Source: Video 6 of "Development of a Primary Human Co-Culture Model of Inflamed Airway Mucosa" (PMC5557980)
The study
The authors grow primary human airway basal cells at an air-liquid interface on the underside of 3 µm-pore transwell filters, add human blood neutrophils to the basolateral side, and image them with micro-optical coherence tomography (µOCT).

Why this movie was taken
It is the drug-treated member of a pair; another movie shows the vehicle (DMSO) control. The epithelium was pre-treated for two hours with CDC (50 µM in the methods), an inhibitor of 12-lipoxygenase, an enzyme in the synthesis of the lipid hepoxilin A3. It was washed, infected apically with Pseudomonas aeruginosa PAO1 for one hour, and washed again before neutrophils were added. Single 3D view, label-free: grey brightness is reflected light, not a cell-specific marker. The beam comes from below; the holder's transparent bottom is about 100 µm from the transwell. By the methods, one volume was taken every 10 min for two hours, starting right after neutrophils were added. No clock, labels or scale bar are visible in the supplied frames.

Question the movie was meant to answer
How do neutrophils behave over time at an infected epithelium pre-treated with CDC, and where are they found?

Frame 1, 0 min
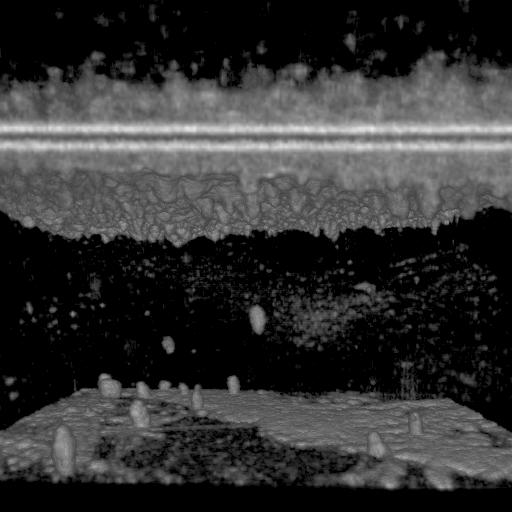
The tissue is a human airway epithelium hanging upside down from its filter, whose two faces are the paired bright lines. Its basal side meets the membrane, and its uneven apical surface points down into the fluid above the chamber floor. Neutrophils were added on the basolateral side, above the filter. To reach the lumen they must squeeze through 3 µm pores and then between epithelial cells, past their junctions. In other work, infected epithelium uses 12-lipoxygenase to make hepoxilin A3, which is released apically and forms a gradient that draws neutrophils across [PMC5557605]. CDC should weaken that cue, so the test is how many neutrophils still cross, while other attractants, including bacterial products and LTB4 made by neutrophils themselves, may remain.

At the start, the neutrophils are probably still settling: a lumpy layer lies on the filter with separate bodies above it, although scattered light may thicken that layer. The epithelium looks continuous in this view. The apical side is not empty. About ten cell-sized bodies rest on the floor and a couple hang in the fluid. The fine patchy haze around them could be mucus, debris or fixed optical background, so it is not evidence of bacteria. Without a label, the cell-sized bodies could be shed epithelial cells or early-crossing neutrophils, so they set the baseline for later counts.

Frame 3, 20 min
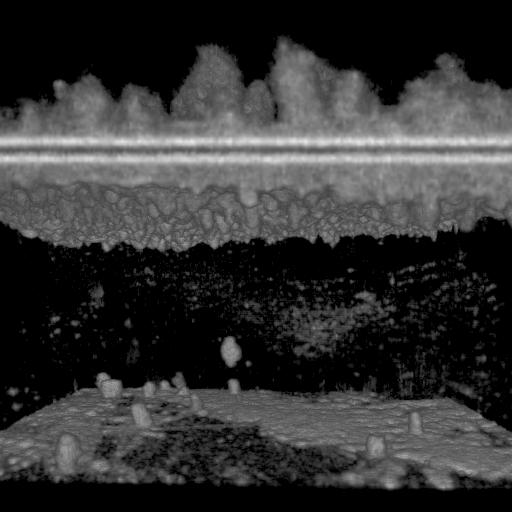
The neutrophils have settled and gathered into clusters on the basolateral face of the filter. The loose bodies above it are gone, and the fairly even, lumpy layer has become separate mounds with deep gaps between them. Gravity explains the settling, but piling up and leaving gaps suggests active crawling and cell-to-cell adhesion. In other work, neutrophils swarm by relaying LTB4 to one another [PMC7372224] and stick together through β2 integrins. That probably applies here, since the neutrophils were added after CDC was washed off, leaving their own LTB4 synthesis largely intact. DMSO-treated tissue has similar mounds at this time, so clustering is not an effect of CDC.

Clustering has not brought a wave of crossing. The epithelium looks continuous, and the floor still carries only about a dozen bodies. One of the two suspended bodies may have sunk to join them. A few floor bodies have shifted or changed shape, so some may be living neutrophils, though drift could also move shed cells. The empty lumen does not yet show a weakened hepoxilin A3 cue, because the floor under the DMSO-treated epithelium is just as bare this early.

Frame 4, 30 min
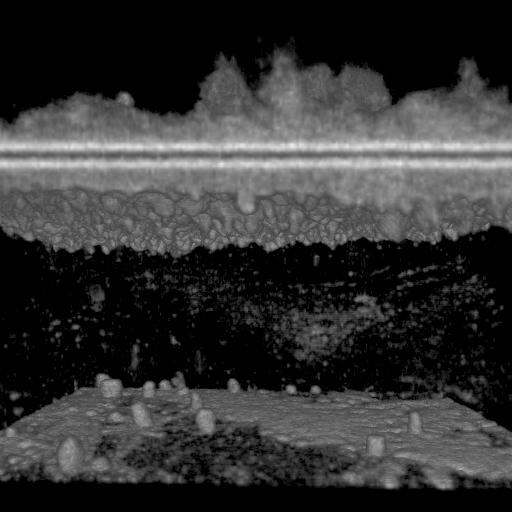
The neutrophils are still rearranging on the basolateral side. The separate mounds toward one end have joined into one broad, lower swell, while the taller central clusters have changed outline and the deep cleft between them has partly filled at its base. Cells probably crawl between clusters and spread over the filter, pulled by signals from one another and perhaps by chemoattractant leaking through the pores. Passive slumping could contribute to the lowering, but less easily explains the reshaped peaks.

Few cells appear to be reaching the lumen. The large suspended body is gone and a similar one now rests on the floor, so it probably sank. A handful of smaller bodies are also new there, two of them together near the far edge, and a small one hangs just below the epithelium; these could be the first crossers or shed cells. The epithelium looks continuous, and one rounded bulge on its apical side stays attached, so it is not evidence of crossing. Scarce crossing is not yet a sign of CDC, since the DMSO-treated epithelium also has an almost bare floor in its first half hour.

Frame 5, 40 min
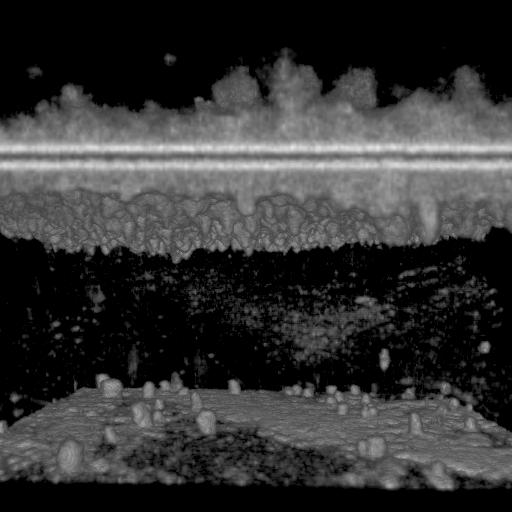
Neutrophils now seem to be crossing into the lumen. In ten minutes the floor bodies roughly double, with about fifteen new small ones, and two more hang in the fluid, probably sinking. Most newcomers lie on one side of the floor, the same side where a column on the epithelium's apical surface, until now only a faint ridge, has become prominent and longer. They may have left through one shared site: in other epithelia, neutrophils cross in groups at distinct sites, seeming to follow each other once the barrier is breached, and stay stuck to one another and to the apical surface for a time [PMC5377939]. The column could be such an attached group or a mucus strand, and no cell is seen detaching from it. Shed epithelial cells could also contribute, but the epithelium stays continuous and does not visibly thin.

On the basolateral side, the broad swell has flattened and the central clusters have narrowed and separated again, so neutrophils are still redistributing; losses to crossing may be too small to see. CDC has not abolished migration, perhaps because residual hepoxilin A3, LTB4 or bacterial products still attract cells. Nor has it obviously delayed the first arrivals, since the DMSO floor is still nearly bare at 40 min.

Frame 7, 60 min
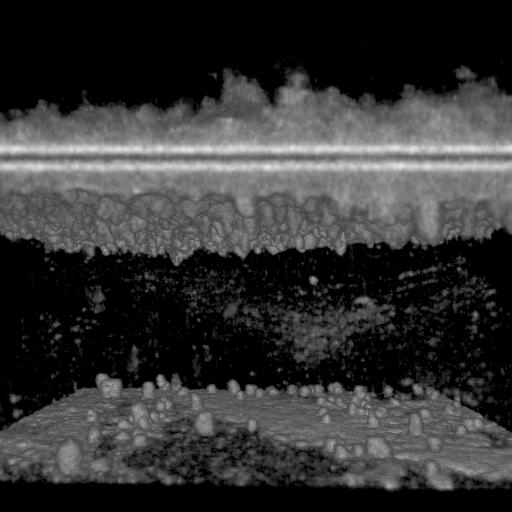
Neutrophils probably keep crossing, and no longer mainly on one side. Over twenty minutes the floor gains roughly thirty more small bodies, including along its far middle edge and in the opposite half, which had few newcomers before. The two suspended bodies are gone, probably sunk, and a compact new one hangs below the epithelium, perhaps a recent crosser on its way down. The average gain per ten minutes is similar to that of the previous interval. Several exit sites would explain the spread, although neutrophils could also crawl across the floor after landing.

The column that I linked to a shared exit persists and is slightly longer and broader, and the thick apical patch beside it also protrudes further, while the epithelium elsewhere keeps its thickness. A group of neutrophils collecting on the apical surface is therefore a real possibility, alongside mucus or an epithelial fold. Larger hanging masses form in the DMSO-treated tissue. A few cell-sized points now project from the apical surface nearby and could be emerging neutrophils.

On the basolateral side, the separate central clusters have lowered and partly merged into a broad slope. Neutrophils are probably spreading over the filter, while some enter its pores. A layer remains there, so crossing is probably partial.

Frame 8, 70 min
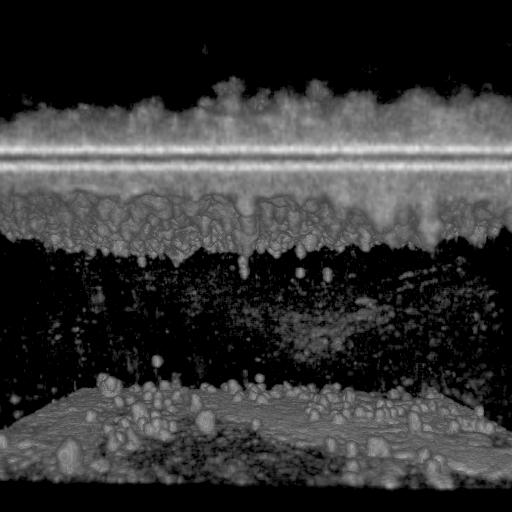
Crossing has sped up, and neutrophils now appear to be caught leaving the epithelium. A small apical point seen ten minutes ago has become a short chain of two or three cell-sized bodies hanging into the lumen. Single bodies bulge from the surface nearby, two hang just beneath it, and two more are close to the floor. This looks like emergence, release and sinking, though no single cell can be followed between volumes. The chain supports several neutrophils using one exit, perhaps through loosened junctions.

The floor gains at least fifteen and perhaps twenty-five or more small bodies in ten minutes, and the area they cover grows faster than in the previous interval. They gather in groups on both sides, either below shared exits or by crawling together. The few large floor bodies barely change and are probably older shed cells or clumps.

The epithelium remains continuous, arguing against wholesale shedding, and the column and thick patch near one end still bulge from its apical side. Basolaterally, the tall central clusters shrink and reshape, but a layer of cells remains. CDC-treated tissue therefore still supports substantial migration, perhaps amplified by LTB4 from neutrophils already across, as in other infected airway epithelia [PMC5557605].

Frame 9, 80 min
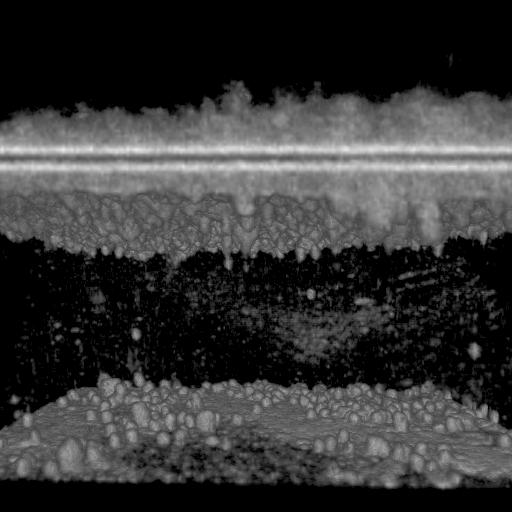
Neutrophils keep crossing at least as fast as before, and they leave through local, repeatedly used sites. The chain hanging into the lumen is gone, leaving at most a faint stub, so its cells were probably released. A new strand, one or two cells long, now projects right beside it. Nearby, where one cell bulged with another free beneath it, two bulges now sit side by side, as expected if later neutrophils follow loosened junctions. Three clear bodies now hang lower in the fluid; free neutrophils should fall through it in under a minute, so these are probably newly released cells, not those seen ten minutes ago. Toward the tissue edge, the attached apical patch and column bulge a little further, so some cells may be staying on the epithelium.

The floor gains roughly 30 bodies, most densely along its far edge and in one half. In the other half, a tight group has loosened and spread while the large bodies stayed put. That favours neutrophils crawling on the floor over passive drift.

The epithelium remains continuous. Basolaterally, some clusters have flattened or narrowed and the layer is thinner than at 20 min, consistent with cells leaving or spreading, though a layer remains. CDC has clearly not blocked migration here.

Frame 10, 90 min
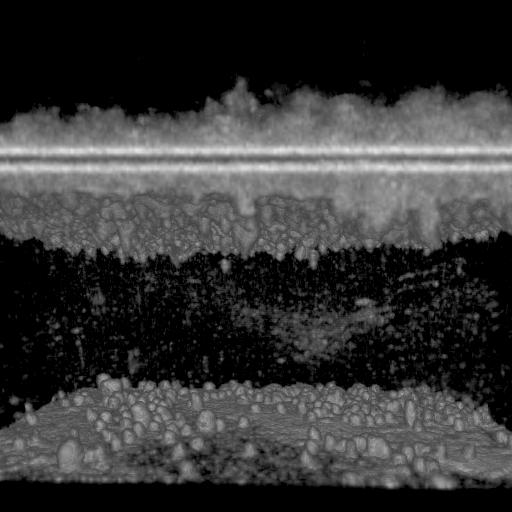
Neutrophils are still leaving through the same two neighbouring sites. The short strand seen ten minutes ago has given way to a compact, cell-sized body just beneath the same spot, apparently detached or held by a thin thread. Of the two side-by-side bulges, one has swollen and the other has stretched into a strand about two cells long, so emergence there continues.

The clear bodies suspended at 80 minutes are gone and no obvious replacements hang in mid-fluid. By my estimate a free neutrophil falls this distance in under a minute, so such bodies show only that moment's release, and their absence is weak evidence of slowing.

The floor population is denser around one large, stationary body and along the far edge, while small cells now occupy some formerly bare floor. Local crawling and new arrivals could both contribute, and crowding makes the gain hard to count, but the covered area has grown only slightly on the far half, far less than in the ten minutes before. Basolaterally, clusters have partly filled a gap beside the tallest peak, so neutrophils are still regrouping there. The layer has stopped thinning, above an epithelium that remains continuous.

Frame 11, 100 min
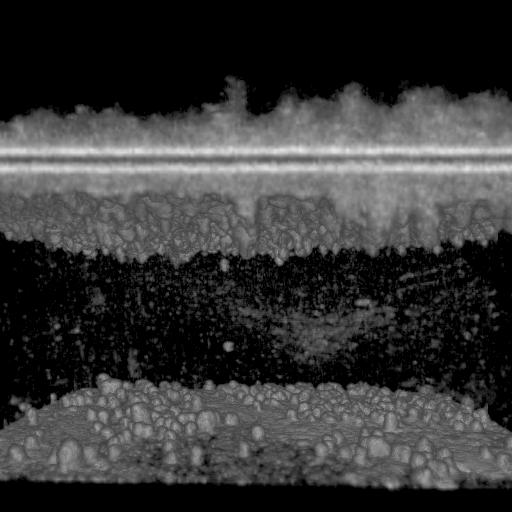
Neutrophils are still being released, but from fewer visible exits. The two-cell strand and its swollen neighbour are gone from the apical surface, so those cells probably dropped or pulled back, and one bulge beside them now protrudes slightly further. The attached column near the tissue edge has also shortened, while the patch beside it persists. The compact body just beneath the epithelium has not moved in ten minutes. A free cell would have sunk, so it is probably tethered by mucus or a thin thread, unless a second cell has taken the same place. One clear body hangs in mid-fluid almost directly below it, probably a neutrophil caught shortly after release.

On the floor, the large bodies stay put while many small ones change places, including a tall one near the far edge, consistent with crawling. I see no clear net gain on the far half, so arrivals may be slowing, though crowding hides newcomers and the near half may still be filling.

Basolaterally, neutrophils have regrouped into sharper clusters: the gap beside the tallest peak has reopened, and a new peak has risen from a broad swell. A layer still covers the filter, but scattered light contributes to it, so I cannot tell whether supply or attraction now limits crossing.

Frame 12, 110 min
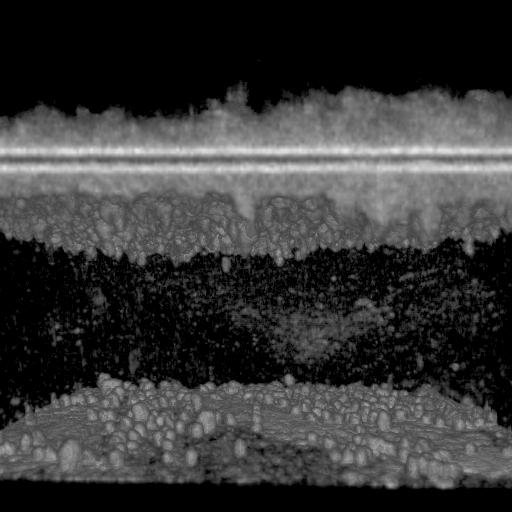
Neutrophils are probably still leaving the epithelium, but now at scattered, changing sites. A projection one to two cells long has appeared on the apical surface, well away from the earlier exits and near the edge of the imaged tissue. Between them, several rounded points have flattened, so those cells either dropped or pulled back, and the attached apical patch nearby has begun to recede. The compact body beneath the epithelium still hangs in place after twenty minutes, which strengthens the tether reading. The clear mid-fluid body is gone, probably sunk.

On the floor, most large bodies stay put while small ones regroup: some near-side cells have packed into a row and one broad clump looks lumpier. I again see no clear net gain, so crossing may be levelling off, though crowding and crawling out of view could hide arrivals.

Basolaterally, the tallest cluster has lowered and neighbouring peaks have merged into a broad swell, so the sharper clusters of ten minutes ago were transient. After CDC, many neutrophils have probably reached the lumen while others remain above the filter. At the same time the DMSO-treated tissue has a much fuller floor, as well as large cell masses still hanging from its apical surface.

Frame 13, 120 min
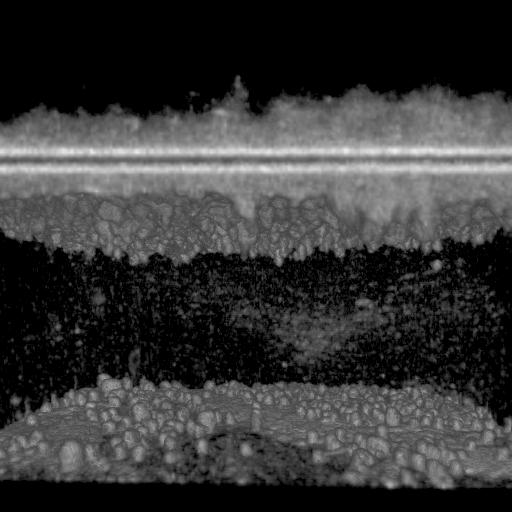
Neutrophils are probably still being released two hours after they were added. The projection near the tissue edge is gone, and one clear, rounded body hangs just beneath the epithelium a few cell widths away. Since a free cell sinks quickly, it either left very recently or is tethered, and it need not come from that projection. The compact body that hung in place for twenty minutes has also disappeared, so its tether probably gave way or it pulled back. The attached apical patch and column have receded slightly further.

On the floor, small cells keep changing places: the packed near-side row has loosened while the largest body stays put, which fits continued crawling. I again see no clear net gain, so release probably continues at a low rate, though crowding hides newcomers.

Basolaterally, the tallest cluster has narrowed and risen again, and a layer of cells remains above a continuous epithelium. CDC pre-treatment therefore left substantial apparent crossing, but less than in the DMSO movie, where neutrophil-like bodies carpet most of the floor at this time and cell masses still hang from the apical surface. One pair of samples cannot separate the drug from tissue-to-tissue variation.

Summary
Neutrophils must pass from the basolateral fluid through filter pores and between epithelial cells to reach the lumen. In other work, infected epithelium draws them across with hepoxilin A3 and arrivals amplify recruitment with LTB4 [PMC5557605]; CDC should weaken the first cue. At 0 min neutrophils formed a lumpy layer on the filter, with others apparently still settling. By 20 min they had gathered into mounds, which then lowered while merging and re-forming; the layer, scatter included, lost about a quarter of its apparent thickness by 80 min and then held. The lumen changed little until about 40 min, when small bodies, probably neutrophils, roughly doubled on the chamber floor. Arrivals rose most from 60 to 80 min; at 70 min cell-sized bodies protruded from the apical surface, hung beneath it and lay on the floor, consistent with emergence, release and sinking. One apical patch and column thickened from 40 to 80 min and later receded, possibly neutrophils staying attached. The covered floor area changed little after 90 min, though crowding hides newcomers and cells kept rearranging, probably by crawling. The epithelium looked continuous throughout. The 10 and 50 min frames repeat the ones before them, so early timings are uncertain by about ten minutes.

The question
Largely answered for this sample. After CDC, neutrophils clustered above the filter, and many apparently crossed after a lag and collected on the chamber floor. Compare 0 min, with about ten floor bodies, with 40, 70 and 120 min, when over a hundred were present. At 120 min they occupied a basolateral layer and the floor, with few free in between and perhaps some attached apically. Cells inside the epithelium cannot be distinguished, and identity is inferred because nothing is labelled. In the DMSO movie, mounds and first arrivals look similar and the floor is about equally covered at 60 min. By 90–120 min about 80% of the far floor has changed, against just over 40% here, and large cell masses hang from the apical surface that this tissue nearly lacks. CDC therefore did not abolish or clearly delay crossing, but it goes with a smaller later wave and far less apical clustering. This is one pair, so replicate counts are needed.

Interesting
1. Arrivals lag, surge around 60–80 min, then level off; the DMSO tissue climbs to about twice the coverage before levelling. Weak hepoxilin A3 signalling may recruit too few early crossers to build a full LTB4 relay. The lag, surge and lower plateau are fairly certain; the mechanism is not. Count labelled neutrophils with and without CDC, crossed with an LTB4-receptor (BLT1) blocker or neutrophil 5-lipoxygenase inhibition.

2. Neighbouring apical sites produced chains or repeated bulges from 70 to 90 min, then other sites appeared. In an intestinal epithelium, neutrophils also cross in groups at distinct sites and stay adherent for a time [PMC5377939]. Early neutrophils may loosen junctions locally, or infected patches may attract more cells. Moderate confidence, because ten-minute sampling cannot follow single cells and mucus strands could look similar. Image labelled neutrophils, bacteria and ZO-1 every few seconds.

3. Basolateral clusters formed by 20 min, then repeatedly merged and re-formed. DMSO tissue shows them too, so they do not depend on CDC. This resembles swarming, but could be adhesion among crowded cells. Confident about the rearrangement, unsure of the cause. Compare uninfected epithelium, bare filters, and BLT1 or β2-integrin blockade, checking whether clusters lie above exit sites.

